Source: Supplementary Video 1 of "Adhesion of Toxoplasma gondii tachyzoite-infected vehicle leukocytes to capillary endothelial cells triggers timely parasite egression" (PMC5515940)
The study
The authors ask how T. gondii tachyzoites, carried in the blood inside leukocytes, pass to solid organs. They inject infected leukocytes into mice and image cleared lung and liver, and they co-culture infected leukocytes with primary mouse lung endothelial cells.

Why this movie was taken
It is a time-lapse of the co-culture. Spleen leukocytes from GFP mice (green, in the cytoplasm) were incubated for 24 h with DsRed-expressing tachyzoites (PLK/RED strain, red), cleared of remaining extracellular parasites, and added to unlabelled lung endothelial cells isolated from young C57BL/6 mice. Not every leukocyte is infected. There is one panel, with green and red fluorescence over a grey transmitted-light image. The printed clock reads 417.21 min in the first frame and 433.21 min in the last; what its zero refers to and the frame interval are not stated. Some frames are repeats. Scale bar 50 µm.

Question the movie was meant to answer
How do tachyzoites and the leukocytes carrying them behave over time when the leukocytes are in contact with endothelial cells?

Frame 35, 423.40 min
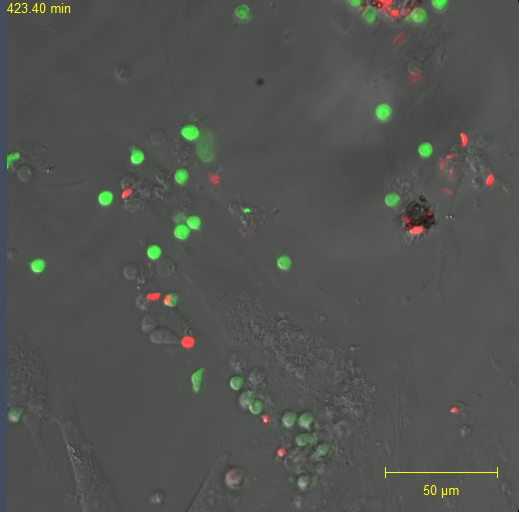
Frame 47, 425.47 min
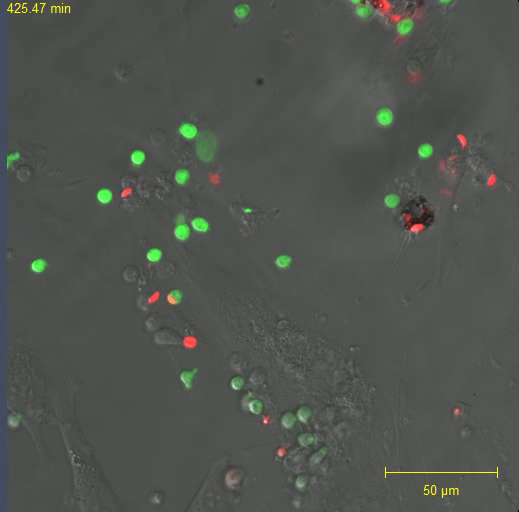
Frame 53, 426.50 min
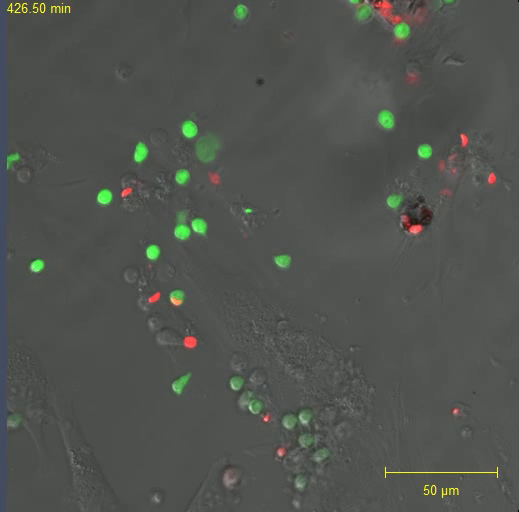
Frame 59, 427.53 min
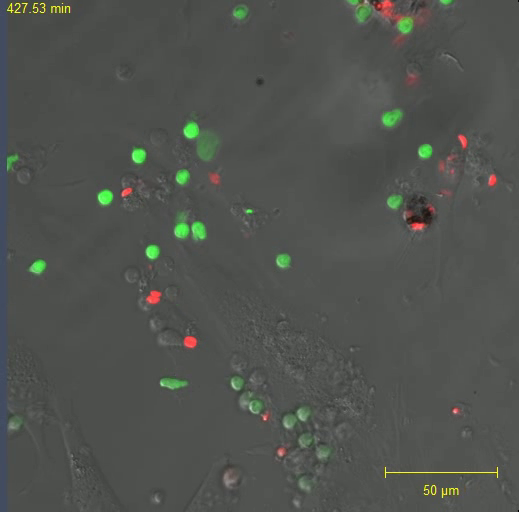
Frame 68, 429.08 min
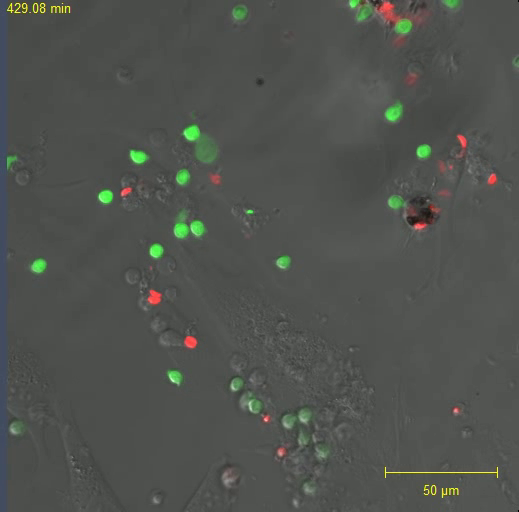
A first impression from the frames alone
DsRed travels around the host periphery for about two minutes before exit, then appears at a different point. Seen: after holding one side of the host for most of the early movie, DsRed moves steadily round from the left flank to the bottom between about 424.4 and 426.5 min, fitted against GFP. By 427.02 min it is emerging at the upper left, so it either reversed or went most of the way round within one step. Inference: a parasite already motile inside its host could be circling beneath the membrane before breaching it, a pre-egress phase lasting minutes, not seconds. Rotation of the whole host is an equal explanation because a round cell gives no landmark.

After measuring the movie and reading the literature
Parasite shifts around its white cell before escape
In one white blood cell a parasite swung about a quarter turn around the inside in the two minutes before it got out; in another cell a parasite travelled even further, but more slowly, without escaping, so whether the quick turn belongs to the escape cannot be settled.

The deciding tests, a landmark on this host cell and more egress events with readable angles, cannot be run on these movies. What follows rests on one egress event.

A tachyzoite sits inside a round, GFP-filled leukocyte about 7.5-8 µm across and takes up nearly half of its profile. Images come every 31 s; frames between are repeats.

The described turn is seen. Averaged over twelve ways of drawing the host, the red body goes from 175 degrees (left) at 424.4 min to 263 degrees (bottom) at 426.5 min, with 4 of 4 steps in one direction. At 427.02 min it is coming out at the upper left while the host is still green; at 427.53 min the GFP is gone. A 31 s gap hides whether it went back or on. One part needs correcting: the parasite was not steady before, but wandered over about 75 degrees, with a swing and return near 422 min that led to no exit.

Does the turn announce exit? The evidence is divided. In the companion movie one carrier with dark beads at its rim moved its red body through about 230 degrees in 19.6 min without egress, so circling alone does not mean exit. Speed tells the other way: at matched length, 0 of 87 two-minute windows in 4 readable carriers reached 88 degrees, 4 of 87 reached 60, and the main carrier's own 10 earlier windows reached at most 53. The final turn is thus the fastest seen. These windows overlap, come from few cells and from purified monocytes, and the two known egressing carriers there were unreadable just before exit. A pre-egress phase is neither shown nor refuted. I hold ordinary movement of host or contents more likely (55%).

What moved is untested. The carrier shifted about 2 µm and brightened during the turn, which suits rolling, and has no usable landmark. In the bead-bearing carrier the rim bead stayed within 43-97 degrees while the red body made its journey, first following it by about 30 degrees and then going back. Beads can slide or be held, and this one was faint in mid-movie.

The paper prints this carrier in Fig. 2e with the red body on different sides, without comment; Figs 3 and 4 and the supplement add nothing on position. Motility onset before vacuole rupture is already recorded. What remains new is the path of a lone parasite in a leukocyte, once with exit and once without.

Verdict: real movement, one event, of a known kind, link to exit undecided.

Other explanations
1. Whole-host rotation or rolling as the mechanism in the main carrier: about 50% (this is compatible with the main reading). The host shifts about 2 µm and changes brightness during the turn; no landmark resolves. 2. A parasite already motile, circling for minutes as a pre-egress phase: about 25%. For: the final turn is the fastest in either movie and motility before vacuole rupture is known, mainly under inducers. Against: slower, larger circling occurs without exit (1 carrier); no motile state is measured. 3. Movement of DsRed relative to the host in Video 2: the rim bead ranged over 43-97 degrees while DsRed went about 230. The bead first moved with DsRed by about 30 degrees, then back by about 50, so part of the turn may be rolling; it was faint or absent in frames 169-379, and beads may slide or be held from outside. 4. Shared disturbance with the neighbouring free parasite: its axis turned about 60 degrees over frames 29-53, level correlation 0.64, step correlation 0.00; about 10%. 5. Repeats, drift or threshold: rejected, though the whole-frame drift check may be dominated by the static overlay; the angle is relative to the host.

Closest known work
Nearest opened: PMC9113570 (passages) marks onset of tachyzoite motility separately from vacuole rupture; in plp1-deficient parasites exit comes substantially later than motility onset. Same: movement inside can precede exit. Differs: replicated vacuoles, mostly induced, no angle, not leukocytes. Left as new: a lone tachyzoite's angular path in a leukocyte before unprompted exit (n = 1) and a slower one without exit (n = 1). PMC4636360 (opened, passages): MyoA phosphorylation by CDPK3 starts motility at egress; gliding types scored in extracellular parasites. PMC4223073 and PMC6152992 (opened, passages): triggers of motility and early egress, no circling in the passages returned. PMC4446200 (not opened, abstract opening): infected NK cells hypermotile, about the host cell. PMC5515940: source. None of 8 searches gave a report of circling in a leukocyte before exit; the search covers titles and abstracts only.

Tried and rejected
My first reading, that a non-egressing carrier equals the main one and so refutes the idea, was withdrawn after the matched-window test: it circles as far but not as fast. My first claim that two egressing carriers lack circling was also withdrawn: with a readability limit (DsRed at least 2.2 px off centre) one gives 2 windows (maximum 23 degrees) and the other none. Fates of two of the four readable carriers (track lost at frame 211; frames 295-349 only) were not checked. Host texture as landmark: none visible. Other infected cells of the main movie as controls: out of focus or not in a green host; the dark cell was only looked at. First angle run lost the orange rim, replaced by checks. First bead tracker stuck, replaced by sector measurement, still weak in mid-movie. Large angle jumps in carriers with central saturated red are not real turns and were not used.

